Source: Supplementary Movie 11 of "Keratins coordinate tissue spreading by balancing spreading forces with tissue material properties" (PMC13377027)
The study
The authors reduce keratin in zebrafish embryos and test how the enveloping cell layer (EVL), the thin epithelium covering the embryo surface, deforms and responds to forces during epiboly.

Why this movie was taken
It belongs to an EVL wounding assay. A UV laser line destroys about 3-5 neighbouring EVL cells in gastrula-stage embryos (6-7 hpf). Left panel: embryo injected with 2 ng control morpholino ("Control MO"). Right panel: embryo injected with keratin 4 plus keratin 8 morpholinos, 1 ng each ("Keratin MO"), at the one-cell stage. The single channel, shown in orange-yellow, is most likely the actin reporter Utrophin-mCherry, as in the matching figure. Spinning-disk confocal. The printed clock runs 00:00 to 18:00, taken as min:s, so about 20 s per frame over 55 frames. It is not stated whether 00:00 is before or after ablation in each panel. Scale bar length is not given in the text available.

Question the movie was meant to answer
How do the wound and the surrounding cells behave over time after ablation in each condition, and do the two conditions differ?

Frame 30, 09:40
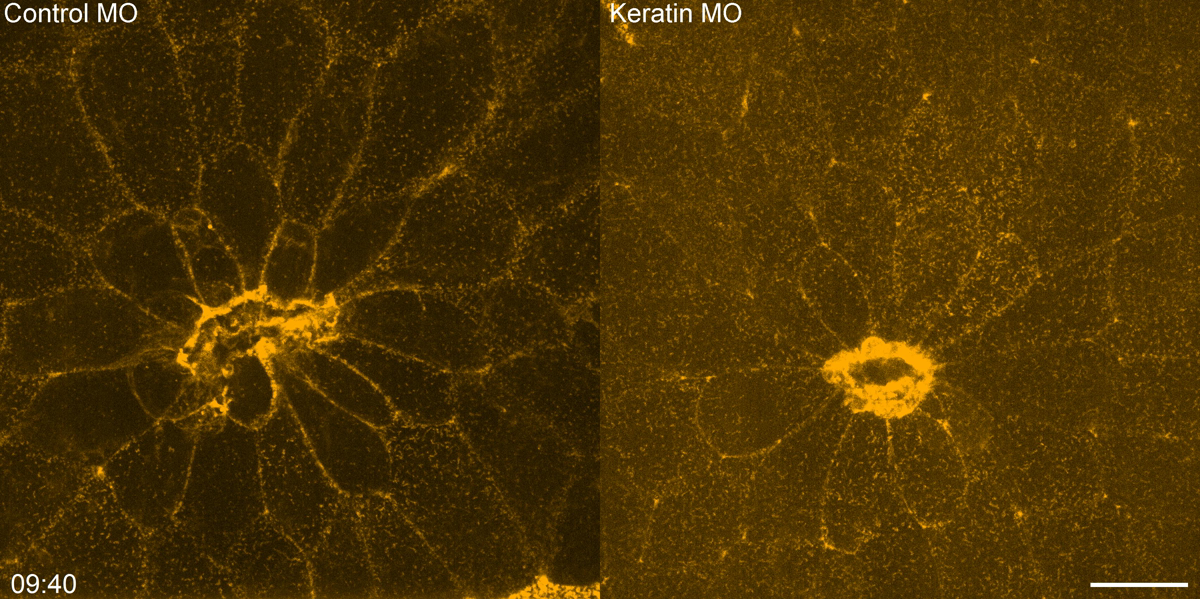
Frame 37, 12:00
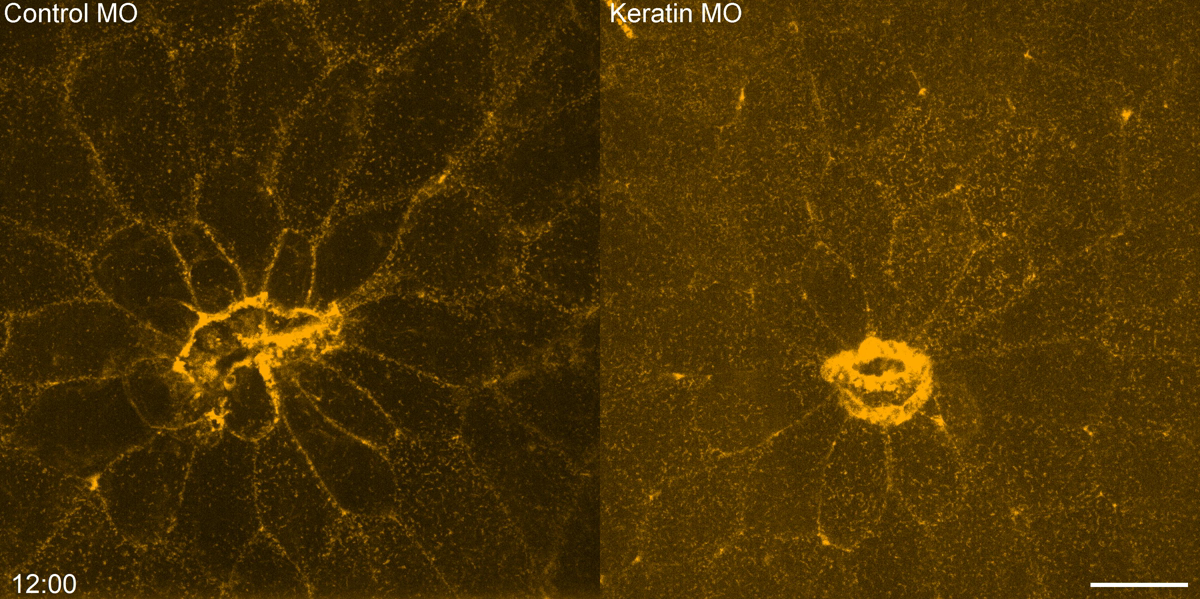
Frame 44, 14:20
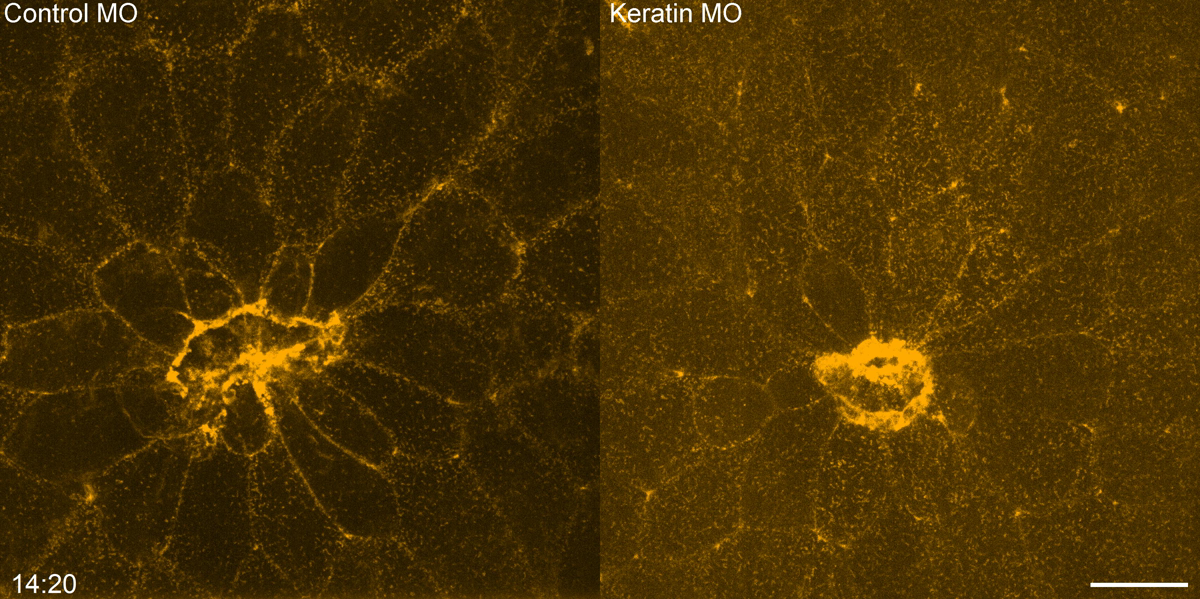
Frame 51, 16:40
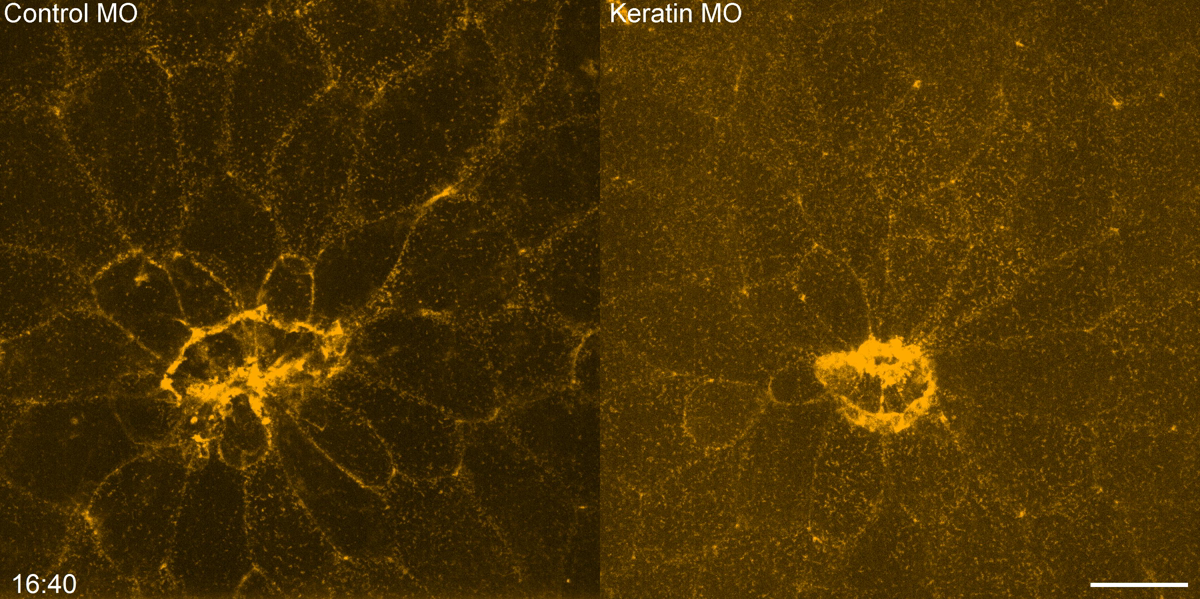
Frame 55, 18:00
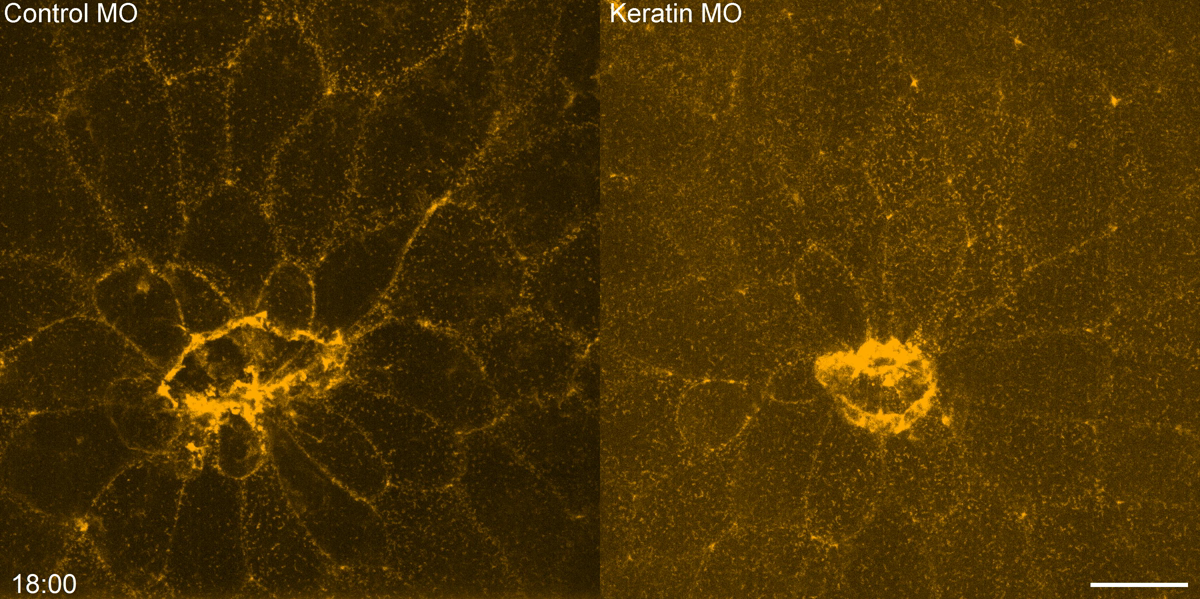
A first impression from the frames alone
The outer actin rim stops shrinking and widens while the opening inside it keeps closing. Seen: from about 09:40 both outer rims stop shortening and give way outward, yet the interior fills. The knockdown forms an inner arc. In the control a bar and then a star-shaped mesh separates from the far rim. The earlier comparison with the keratin recording puts far-side cells beyond that rim. Inference: closure switches from cable contraction to cell fronts that leave the cable behind, so rim perimeter would be a poor measure of healing. Two-step closure is known elsewhere; a rim that re-expands during sealing is the less expected part.

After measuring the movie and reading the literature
Cells overtake their own wound ring while sealing
In two fish-embryo skin wounds, the bright actin ring that first cinches the hole later widens, and in the one where cell contents were also labelled, cells on one side stretch past the ring to fill the gap.

The tests that would establish mechanism (depth-resolved membrane label, tension, inhibitors, more embryos) cannot be run here. What follows describes two wounds.

When several enveloping-layer cells are destroyed, neighbours gather actin into a ring and the hole shrinks. Does that ring later stop being the closing edge?

In the control the answer is yes on one side. Movie 10 is the same recording with a keratin channel. At frame 16 the keratin-filled front of the far cells sits on the cable. By frame 55 it lies a median 13 µm beyond it, in 12 of 12 usable columns, with filament bundles crossing the cable unbroken. The cable lengthens from 46 to 58 µm. The material inside is living neighbour cell, not debris.

In the knockdown the ring contracts to 402 µm2 at frame 18, then widens to 622. At frame 30 its near-side band splits, one layer moving inward about 5 µm and the other outward about 3 µm. A faint line inside the arc holds its position in 16 of 18 frames, near a cell border outside. This suggests cells crossed the arc, but without a cell label a contracting cut-cell remnant remains possible.

Several results go against the first reading. Widening begins before 09:40. The knockdown opening re-widened from 39 to 66 µm2 before sealing, so closing was not continuous. Overtaking is one-sided. The control tissue as a whole expands late. Tissue beside the control cable stretches only -2 to +3% along it, and knockdown tissue does not expand enough to explain the ring, but that tracking was noisy. Projection of a tilted rim, with an apical ring above an advancing base, cannot be excluded. Protrusive drive and falling tension are inferences.

The paper describes a leading-edge cable and closure. Its wound-area plot ends near five minutes, Supplementary Fig. 4 covers the first two minutes, and its model keeps tension on the wound edge until closure. I found no mention of the late phase.

The parts are known. In cultured sheets neighbours seal beneath a dying cell while an apical cable persists; Xenopus embryo wounds pass from cable to protrusion. I did not find a multicellular ring that lengthens while cells overtake it in this tissue, in a limited search. I judge it a real observation and a new case of known two-mode closure, with a practical point: late outer-ring size is a poor measure of the wound.

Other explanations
1. The rim is still the leading edge and the inside is debris or a cut-cell remnant. Control about 5%: keratin is continuous from live neighbours. Knockdown about 25%: a dying cell's contracting cortex could make the inner arc. The persistent line near a cell border is against this, but faint.
2. Projection of a tilted rim (fixed apical ring, deeper basal edge), with no change of behaviour. About 35%, and it overlaps with the best explanation. For: maximum projections are likely, with no depth shown. Against: separation starts from zero and the cable lengthens.
3. Tissue-wide stretch. Contributes in the control (whole field expands); about 10% as the whole cause there and under 5% in the knockdown, where the tissue around the ring does not expand. It cannot explain the front overtaking the cable.
4. Focus, threshold or splice artefact. Under 5%: jumps are at f6 (knockdown) and f16 (control), none in f30-55; intensity is steady.

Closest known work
NEAREST: PMC7810754 (opened), extrusion in MDCK sheets. Same: neighbours send lamellipodia under the dying cell and seal basally while a cable remains apically, so front and cable part. Differs: culture, single dying cell, protrusion early; no cable lengthening in the passages read.
PMC3820245 (opened), Xenopus embryo wounds. Same: cable phase, then Rac/Cdc42 protrusion and zippering. Differs: protrusions at the wound edge, tens of minutes; no overtaken or widening cable in the passages read.
PMC10328535 (opened), zebrafish larval skin. Neighbours of a dying basal cell fill the gap with lamellipodia; the peripheral actin belongs to the dying cell.
PMC13329811 (opened), Clytia. Lamellipodia first, cable last: the opposite order.
PMC6224566 (abstract only), ring in Src cells extruding from the early zebrafish epithelium.
LEFT AS NEW: in the EVL, a multicellular ring that lengthens late while cells on one side overtake it by about 13 µm. One embryo shows both.

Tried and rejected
- Whole control rim contour: failed, fragmented and clipped; far-cable length used instead.
- First knockdown contour clipped at the top; redone.
- Absolute-threshold keratin front: found nothing even where the front is visible; relative threshold works.
- Keratin-poor area by global threshold: erratic, low-keratin cells merge with the gap; so control opening area over time is not measured.
- A first strain test returned no output; rerun in faster form, with 7-15 px residuals.
- Movie 10 as a repeat: rejected, same recording.
- Onset at 09:40 and a clean switch: rejected.
- A control versus knockdown difference: not claimed, one embryo each.

